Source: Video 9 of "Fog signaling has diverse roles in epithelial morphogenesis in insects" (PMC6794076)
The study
The authors use RNAi and live imaging in embryos of the beetle Tribolium castaneum to test what the Fog signaling pathway does in early development, including in the serosa, an extraembryonic cell layer.

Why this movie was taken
It is part of the wildtype description of serosa cells, made before testing Fog. A wildtype embryo transiently expresses the membrane marker GAP43-YFP (green, cell outlines) from injected mRNA. Coloured dots are manually tracked serosa cells at or near the boundary between the serosa and the germ rudiment (embryo plus amnion), coloured as rows, with pink closest to the boundary; similar hues appear in more than one row. Only cells visible from the start are marked. Single panel, dorsolateral side, confocal maximum intensity projection of one egg hemisphere; anterior left, ventral down. The printed clock runs from 0 to 375 min. No scale bar is visible in the two frames checked.

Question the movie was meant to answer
How do serosa cells at and near the boundary behave over time, relative to one another and to the boundary?

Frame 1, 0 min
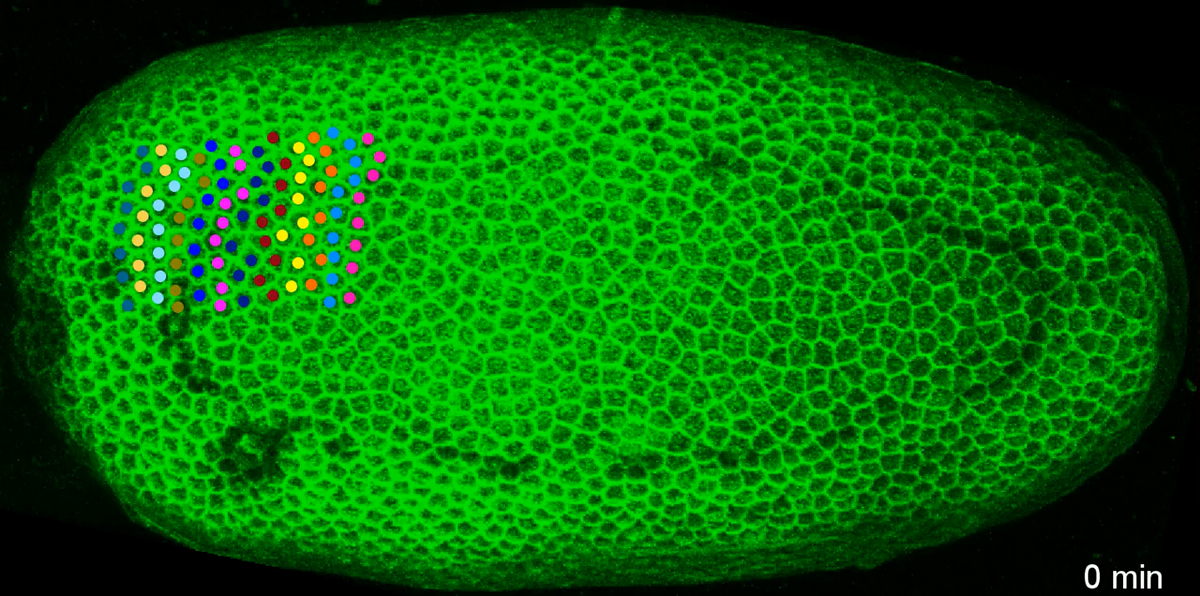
The Tribolium blastoderm is a single epithelial sheet around the yolk, and here it still looks nearly uniform: GAP43-YFP in the membranes outlines small, closely packed polygonal cells from pole to pole, with no fold or abrupt change in cell shape marking future tissues. Only at the posterior pole has the sheet already drawn slightly away from the egg envelope. From other work, the anterior-dorsal cells, specified by zerknüllt-1, become serosa. They stop dividing, become polyploid and flatten into a thin squamous layer. The remaining cells form the germ rudiment, which condenses, gastrulates and folds, with its amnion part lining the embryo. As the rudiment sinks inward, the serosa spreads over it and finally closes ventrally, enclosing the egg contents.

That expansion poses a geometric problem. A sheet drawn over the egg's posterior must widen around its girth and then shrink its rim to close. Its cells could stretch, exchange neighbours so that cells enter or leave the rim, or do both. The tracks test this before Fog is perturbed.

At 0 min, the twelve marked rows are compact and ordered, each about one cell wide, with the pink row nearest the germ rudiment. The marked cells closely resemble their unmarked posterior neighbours, so the boundary is not yet evident from cell shape, although fates are probably already assigned.

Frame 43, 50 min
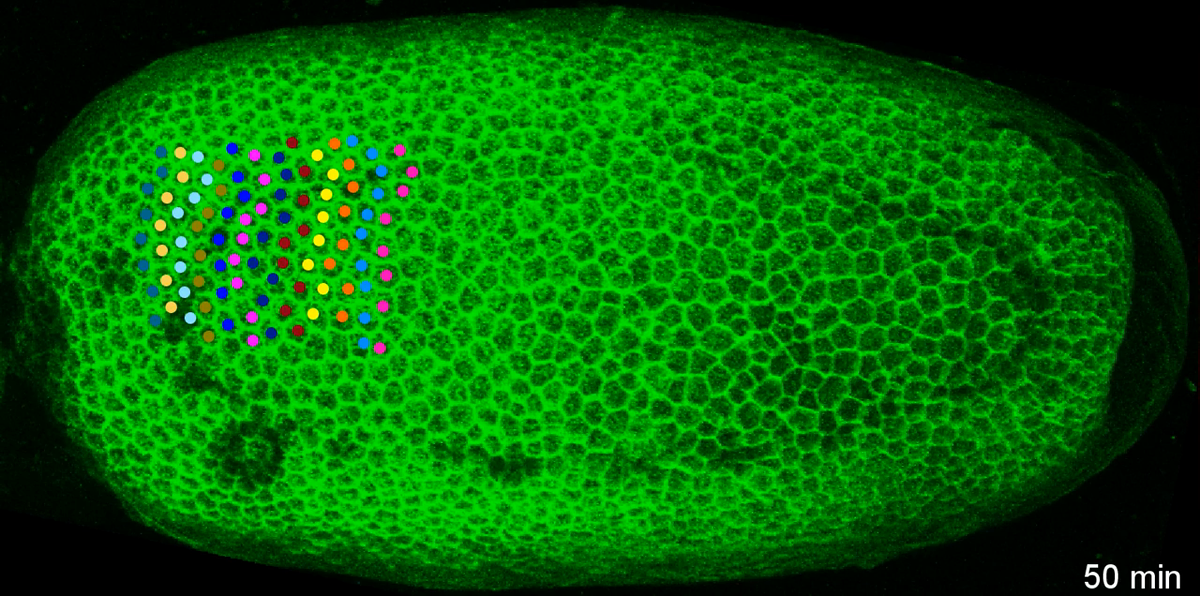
The germ rudiment begins to reshape at the posterior pole while the serosa starts to widen. The posterior epithelium flattens and draws inward from the egg envelope, most strongly toward the ventral side. At mid-pole this withdrawal runs steadily from the start and levels off after about 30 min, whereas the ventral side is still pulling in at 50 min. Cells at this edge look smaller and more crowded, which could reflect apical constriction as the pole prepares to invaginate, though viewing a curving edge in projection would also foreshorten them.

The tracked patch spreads by nearly a fifth around the egg's girth but hardly lengthens along its axis. The spread is gradual, whereas most of its short posterior shift comes after 30 min. Its rows stay intact and all eight pink cells remain in front, so modest cell spreading, not neighbour exchange, probably accounts for the widening. Condensation of the germ rudiment may be pulling the sheet posteriorly, or the serosa may be spreading actively; these tracks cannot distinguish them. Cell shape still reveals no sharp boundary.

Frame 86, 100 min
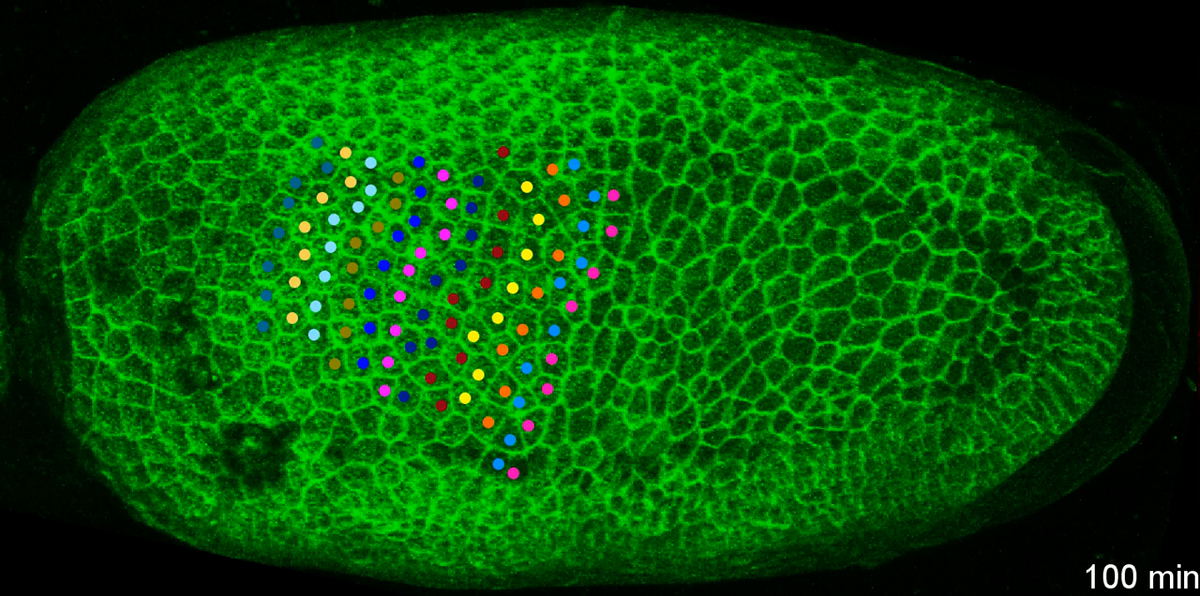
The serosa is now flattening and expanding, and its boundary with the germ rudiment has become visible. Cells anterior to the tracked patch show it most clearly, with wider, thinner-outlined faces by 90–100 min, consistent with a transition to squamous shape. Just behind the pink row, many cells are instead narrow and drawn out roughly parallel to the boundary, probably deformed as the germ rudiment condenses.

The patch accelerates posteriorly after about 65 min, and its dorsal side leads, tilting the boundary. From 85 min it also jerks ventrally and dorsally at alternate five-minute time points by about a third of a cell, all cells together, so something pulsatile, perhaps in the yolk or the rudiment, may already be moving the sheet. Expansion is uneven: the pink row lengthens by about half, the anteriormost row much less, and the patch lengthens along the egg by roughly a quarter. Cell spreading explains much of this, but a second-row cell now sits nearly level with two separated pink cells, an early hint of intercalation into the rim. All eight pink cells remain in front. Serosal spreading and pulling by the rudiment could both drive the shift.

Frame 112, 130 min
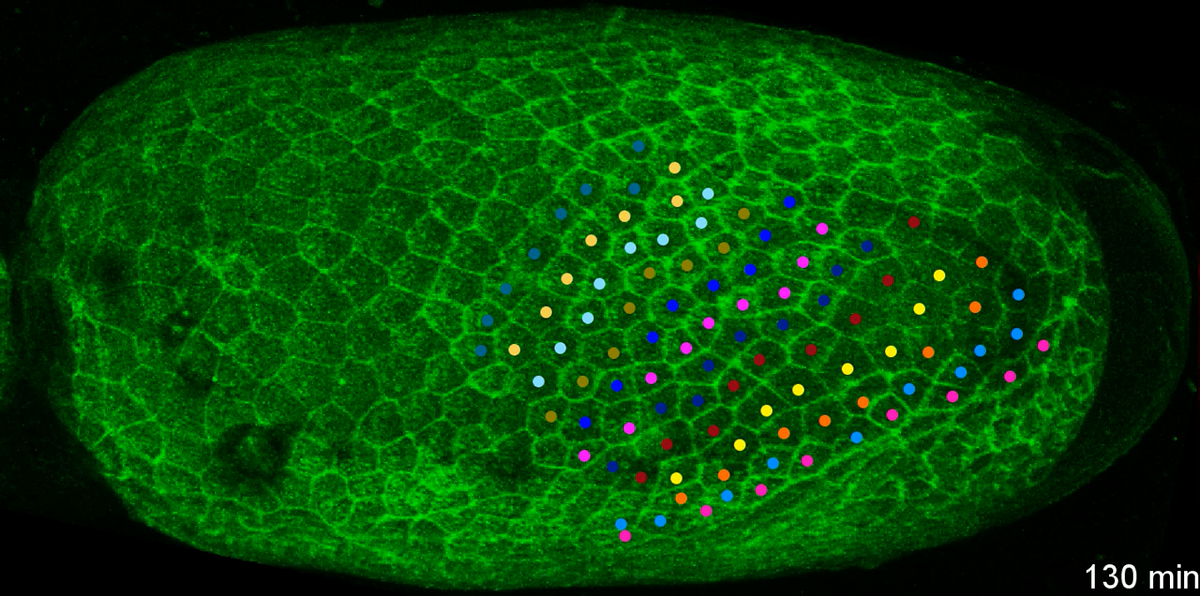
The serosa is now spreading rapidly over the dorsal side toward the posterior pole, as the exposed germ rudiment shrinks to a posterior-ventral wedge. The dorsalmost pink cell travels about three and a half times as far as the ventralmost, and its speed roughly doubles, leaving the boundary strongly oblique. By 130 min that boundary runs as a nearly straight bright line with drawn-out cells streaming alongside it, which suggests tension along the rim. The asymmetry fits dorsal tissue being carried around the pole as the rudiment folds inward, although the fold itself is out of view.

The tracked cells spread as they travel: the five anteriormost rows nearly double their projected area in 30 min. Cells farther anterior also become broader with thin outlines, so squamous flattening without visible division probably supplies most of the new area. Whether these cells push or are stretched by the rudiment's pull remains open.

The pink row lengthens by about half, more than the anteriormost row. Its cells separate, and at least two second-row cells now lie at the rim between them, strengthening the evidence for intercalation. Gaps also open in the third row, where second- and fourth-row cells draw together between separated neighbours, so exchange probably reaches a few cells inward. The rim is therefore gaining cells while it is still widening.

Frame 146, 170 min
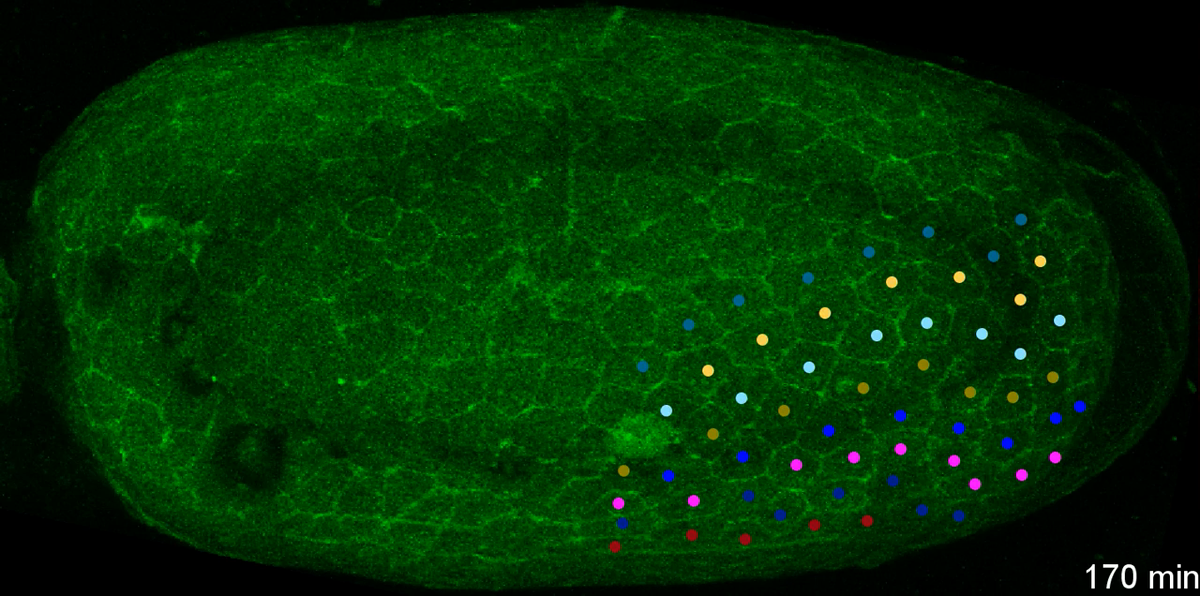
The serosa sweeps over the posterior pole and down toward the ventral side, carrying its boundary with the germ rudiment out of view. The fast phase lasts until about 150 min, when the dorsal end of the anteriormost row has made most of its move; by 160–170 min it barely advances. Dark-red cells lead among the marks still visible at 170 min. All pink and second-row marks vanish together between 135 and 140 min. Most of these cells should by then have reached or rounded the egg's curved edge, but the slow ventralmost ones would barely have got there, so the loss reflects where tracking stopped and says nothing of cells dying or leaving the serosa.

The tracked sheet also turns, its rows swinging from oblique to nearly parallel with the egg's long axis. The anteriormost row lengthens by over half with all eight cells retained, and outlines become faint and widely spaced, as expected while flattening continues. Interior rows zigzag but largely keep their order, arguing against widespread mixing, although near the ventral end a sixth-row cell has come level with the seventh row. At 135 min second-row cells still sat between pink ones; further rim exchange is now hidden. The slowdown could mean the rudiment's pull is easing or resistance to stretch is rising.

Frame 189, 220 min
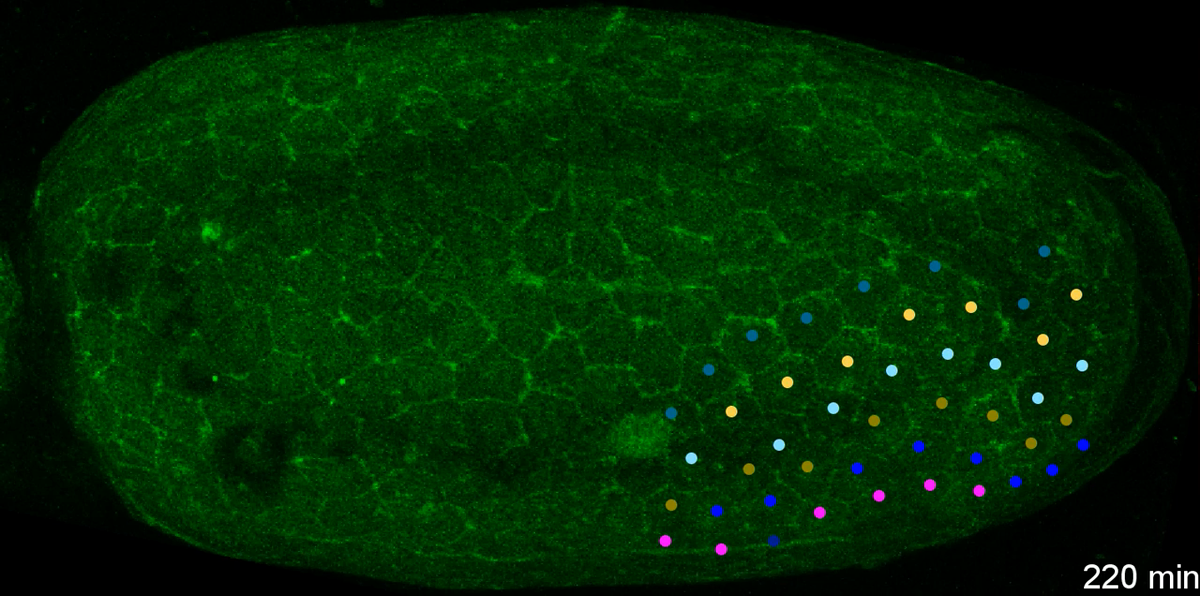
The serosa's long advance has essentially ended, and its visible flank now swings ventrally and dorsally about a nearly fixed position. All the tracked cells lurch ventrally by about two-thirds of a cell spacing at 175 min, and ventral peaks recur at 190, 210 and 220 min with recoils between, yet the patch gains less than half a cell overall. Spots on the shell stay still, which argues against stage drift. The germband and yolk are known to pulsate from about window closure onward (PMC6047830), so similar pulses probably rock the sheet here. Images five minutes apart could miss a faster rhythm.

The anteriormost row keeps all eight cells and its end-to-end length, so net stretching there has stalled. The olive and blue rows nearer the rim keep their cells but shorten by about a tenth, mainly because their anterior ends move posteriorly. This could be early convergence toward a closing serosal window, although curvature may exaggerate it. Meanwhile the tissue at the posterior pole begins to refill its gap beneath the shell, from about 6% to 4% of egg length. Dark-red, most navy and three of the magenta marks disappear at the ventral edge, mostly with the first lurch. The remaining rows largely keep their order, so rim exchange cannot be tested here.

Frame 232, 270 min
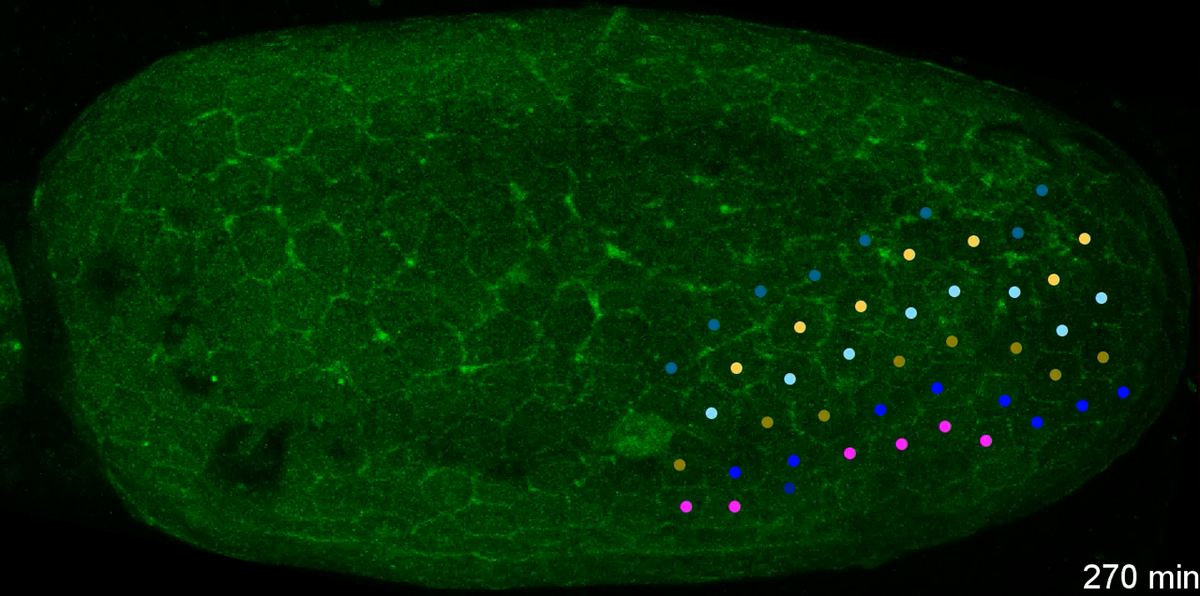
The serosa's visible flank now slides back dorsally, with its cells moving together. The patch jumps dorsally by 225 min, returns by 235, then retreats with little recovery through 270 min. All marked cells visible at 220 min stay in view and row order holds, so neighbour exchange is not driving the motion. The net shift is about one cell spacing, but part of that only reflects starting from the ventral peak of a swing.

All rows shift by similar amounts, the ends near the pole somewhat farther, and the anteriormost row's length barely changes, so most of this is bulk displacement. The blue row re-lengthens by about 7%, which points to reversible strain or projection in its earlier shortening.

The posterior tissue meanwhile refills most of the gap beneath the shell, which falls below about 2% of egg length, so the egg contents are re-expanding or shifting posteriorly beneath the serosa. Retreat on this flank need not mean that the serosal window reopens. The rim is hidden here, but in the study's ventrolateral wildtype movie the window narrows to a small hole by 230 min and has nearly or fully sealed by 260, while that egg's posterior gap refills too. Relief of pull after closure, rolling within the shell or yolk contractions could each shift the sheet.

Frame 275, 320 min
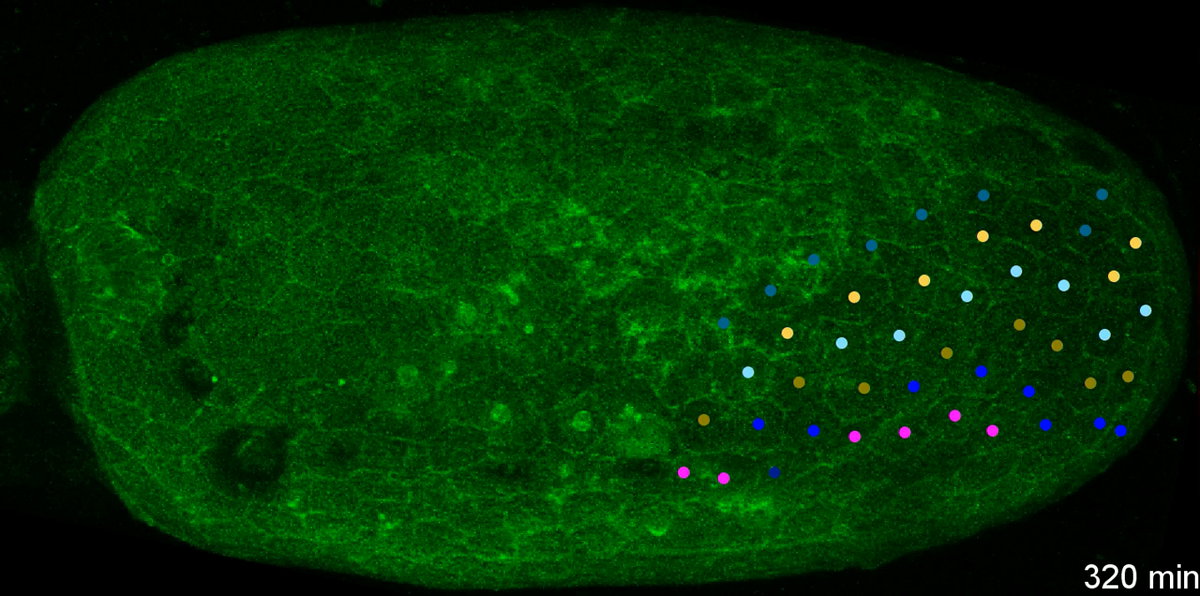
The egg contents finish filling the posterior end of the shell, and the serosa's dorsal retreat gives way to a swirl: cells on the dorsal side drift posteriorly, cells near the pole turn ventrally, and the anterior ends of the rows rise dorsally. The gap at the posterior pole is gone by about 290 min. The dorsal rise of the uppermost rows is mostly over by 295 min, whereas posterior drift continues and the ventral turn at the pole begins after about 285 min. The ventral pink row (a reused hue, not the original rim) barely moves along the egg. Rolling about the long axis cannot explain this pattern alone.

All marked cells visible at 270 min remain, in order, so the sheet turns and shears without obvious mixing. The anteriormost row keeps nearly its length; the blue row shortens by about 9%, mainly where the pole's curvature foreshortens it. Posterior re-expansion of the yolk and embryo probably carries the sheet, at least at first. Pull from the ventral side is less likely to be the main driver, since wildtype windows in this study are essentially closed by 260 min, but the rim is hidden here.

Ragged bright membrane appears mid-flank by about 290 min and small ring-like bodies by about 310, possibly deeper yolk or embryonic material showing through the thin serosa.

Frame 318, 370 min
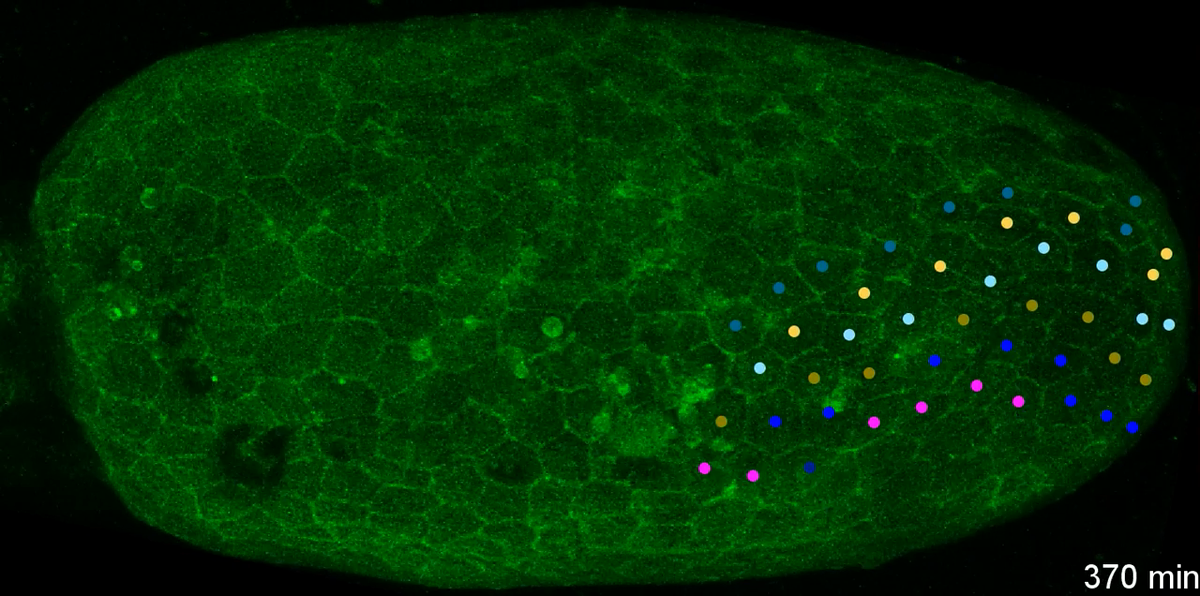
The serosa is settling: its swirl continues as a slow posterior drift, while tracked cells on the ventral side near the pole now rise dorsally. Most of that rise is over by about 350 min; cells near the pole keep creeping posteriorly, and their ventral turn has nearly stopped. The tissue already fills the posterior end of the shell, so the drift now carries cells around the curve of the pole. Continued movement of the hidden embryo and yolk could drive it, but nothing here measures force.

The patch narrows around the girth by about a tenth in its posterior half, while its anteriormost row lengthens by about 5%; foreshortening as cells round the pole may account for part of this. All marked cells stay in order, so cells probably change shape rather than exchange neighbours.

Anterior serosa cells now show clear, broad polygonal outlines, as expected of a squamous sheet. The ragged mid-flank membrane shifts and fades independently of the tracked cells, supporting a deeper origin. Closure itself is not visible on this flank.

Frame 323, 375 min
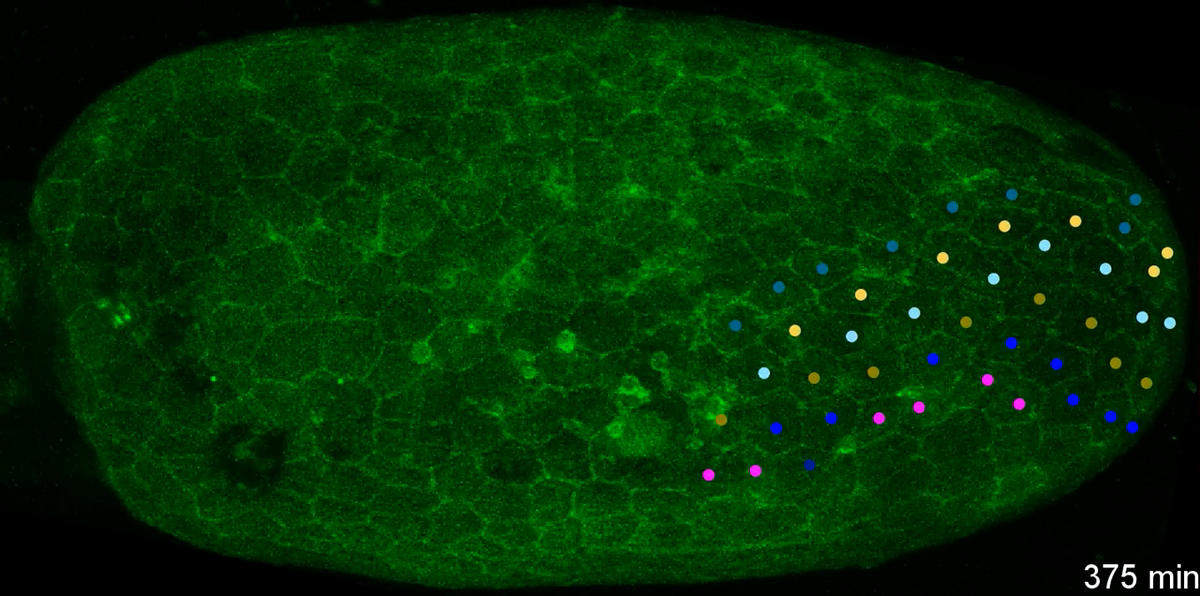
The serosa is nearly at rest over these last five minutes. All the marked cells stay in view and in order, and they move only slightly and in mixed directions, about as far as manual tracking error, so neither the posterior drift nor the dorsal rise can be followed further. The anteriormost row keeps all eight cells and its length, which suggests that stretching on this flank has stopped for now.

Material under the sheet is livelier. Mid-flank ring-like bodies and ragged membrane shift or change shape further than the marked cells nearby, strengthening the case that they lie deeper, probably in yolk or embryo.

Overall, the tracks show a sheet that expands as its cells spread and largely keep their neighbours, while second-row cells enter the rim early on and some exchange reaches the next rows. Neighbour exchange therefore looks strongest near the boundary, as reported for the ventral serosa in other Tribolium embryos, where rim cells later leave so that the window can close (PMC7645651). Whether these rim cells do so cannot be judged, because those events lie outside this view.

